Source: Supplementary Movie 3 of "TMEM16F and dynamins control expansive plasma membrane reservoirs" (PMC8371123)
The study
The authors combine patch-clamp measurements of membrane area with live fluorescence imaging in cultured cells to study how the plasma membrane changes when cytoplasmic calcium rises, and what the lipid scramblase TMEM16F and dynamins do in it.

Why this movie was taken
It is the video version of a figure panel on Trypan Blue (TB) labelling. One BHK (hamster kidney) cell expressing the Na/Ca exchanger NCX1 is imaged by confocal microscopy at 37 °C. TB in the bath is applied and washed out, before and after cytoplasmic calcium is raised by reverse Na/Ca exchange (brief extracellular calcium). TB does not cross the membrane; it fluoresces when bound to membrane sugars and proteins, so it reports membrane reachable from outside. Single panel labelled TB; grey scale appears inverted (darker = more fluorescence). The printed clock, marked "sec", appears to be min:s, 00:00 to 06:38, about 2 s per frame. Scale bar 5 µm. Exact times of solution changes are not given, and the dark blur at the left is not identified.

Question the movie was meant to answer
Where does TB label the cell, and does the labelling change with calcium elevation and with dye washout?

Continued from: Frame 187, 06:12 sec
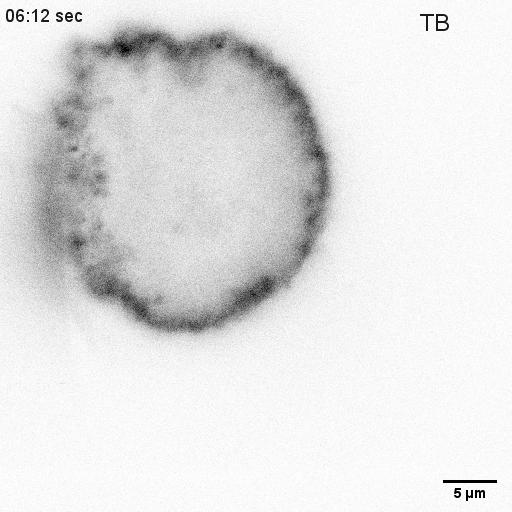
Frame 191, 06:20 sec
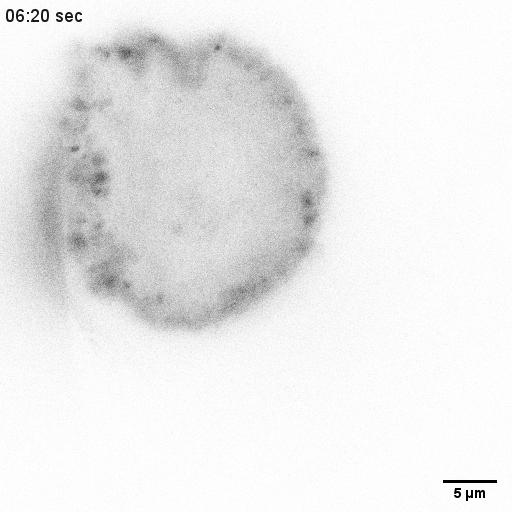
The cell again releases most of its peripheral TB, so the membrane exposed by calcium is still largely open to the bath about four and a half minutes after the pulse. Just before, at 06:14, the rim label jumps by nearly a quarter in one 2 s step and holds to 06:16. Bath fluorescence and the outline do not change with it, so more sites or stronger binding are likelier than more dye or movement, but the trigger is not shown. The band then collapses between 06:18 and 06:20 as the caption disappears.

Losing the rim label uncovers the slower pool. The inner puncta of the attached flank keep their signal and some look darker, a pair just inside the free flank stays distinct where the band was beaded, and the infolding beneath the upper edge retains label in its deep part. Restricted pockets that have not yet emptied would explain this, as would endosomes sealed during the exposure; only the coming fade, or its absence, can help separate them.

The cell centre keeps nearly all the signal it gained in this exposure, now about twice its pre-calcium level. Stray light from the rim would have gone with the rim, so some TB is probably retained inside the cell.

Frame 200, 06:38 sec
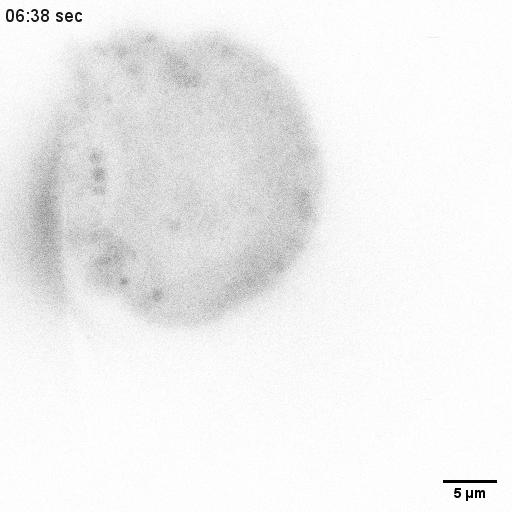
The cell empties its calcium-exposed membrane in two phases. After the collapse at 06:20, the outermost puncta of the attached flank are largely lost by 06:24, as expected for membrane wide open to the bath, while the remaining rim label keeps falling slowly. The inner trio beside that flank stays dark to about 06:28, then pales steadily to 06:38, and the pair inside the free flank fades and blurs. This is the fade I was waiting for: it favours narrow-necked pockets leaking dye over sealed endosomes, although bleaching or focal drift could contribute.

By contrast, the punctum inside the lower rim and its neighbour stay distinct, so general bleaching is not the whole explanation; they are probably closed or tightly labelled compartments. The deep part of the infolding and the lower-flank band again keep diffuse residue, and the central haze declines by only about a tenth.

Across the movie, calcium is followed by a lasting, mostly reversible gain in TB-accessible sites at the periphery, together with a slower, retained rise inside the cell that grows with each dye exposure. The cytoplasm is never flooded, but slight dye entry is likely. TB alone cannot show whether TMEM16F or dynamins caused either change.

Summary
The BHK cell's plasma membrane carries external sites that bind TB and release it within seconds. From 00:00 to 01:42, a thin rim labels and empties repeatedly to the same levels. NCX1 run in reverse probably then raised cytoplasmic calcium: the "Ca" caption is on from 01:46 to 01:54, and rim dye signal rises almost threefold between 01:44 and 01:50, forming a grainy band with puncta. Opening of previously closed invaginations, perhaps with TMEM16F scrambling lipids and dynamin constraint lost, would explain this, though the movie shows neither protein; vesicle fusion or stronger binding remains possible.

The change outlasts calcium. About half of the band's dye signal leaves by 02:08, refills at 02:20, and the cycle repeats at 03:36–03:58 and 05:56–06:24. Puncta and folds fill and fade over tens of seconds, and some residue persists to 06:38. The cell centre, unaffected by TB before calcium, brightens by about half with calcium, climbs again in each later exposure and keeps most of each gain on washout, ending near twice its starting level. TB never floods the cytoplasm, but a small leak or fine endocytosis is likely.

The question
TB labels the cell periphery: thin before calcium (00:00, 01:08), thicker, stronger and punctate during and after it (01:50–02:04, 02:20, 05:56). Washout removes nearly all rim label before calcium (00:14, 01:06). Afterwards it removes about half to three-quarters within seconds, and more over a minute or two, but leaves puncta, diffuse residue and the central haze (05:30, 06:38).

The movie answers clearly, for this one cell, that labelling rises with calcium elevation, and that the new peripheral label is mostly reversible on washout. It answers only partly where the new sites are: reversibility argues against sealed endosomes for most of them, but one confocal section cannot separate opened invaginations from added membrane or denser binding sites. The paper's image stacks of TB-labelled fixed BHK cells support invaginations: the cell given calcium with ionomycin shows many inward tubules and pockets near its edge, the one given calcium alone fewer. This movie does not test mechanism.

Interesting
The central rise is sure; its cause is not. Stray light from the rim would vanish with the rim. Lipid scrambling in other cells left the barrier to impermeant dyes intact (PMC13696883), whereas TB can enter living cells through pores (PMC3167804). A second impermeant dye, Z-stacks and a no-calcium control of equal length would help.

Puncta inside the attached flank fill late and fade after the rim in two exposures (03:44–04:40 and 05:58–06:38). They may be narrow-necked pockets; moderately sure, since focal drift and bleaching contribute. Fast volume imaging with differently sized tracers, with and without dynamin inhibition, could test this.

Rim label jumps by nearly a quarter at 06:14 with bath fluorescence and caption unchanged. The jump is sure, but its trigger is unknown; logged solution switches and a calcium indicator would show whether it is a second response.

The washed profile ends roughly 2–2.5 µm narrower and shorter than early on. Shrinkage is possible, but drawing-in began before calcium and partly reversed, and the cell shifts, so I am unsure. Volumetric imaging with a volume marker would separate volume loss from movement.

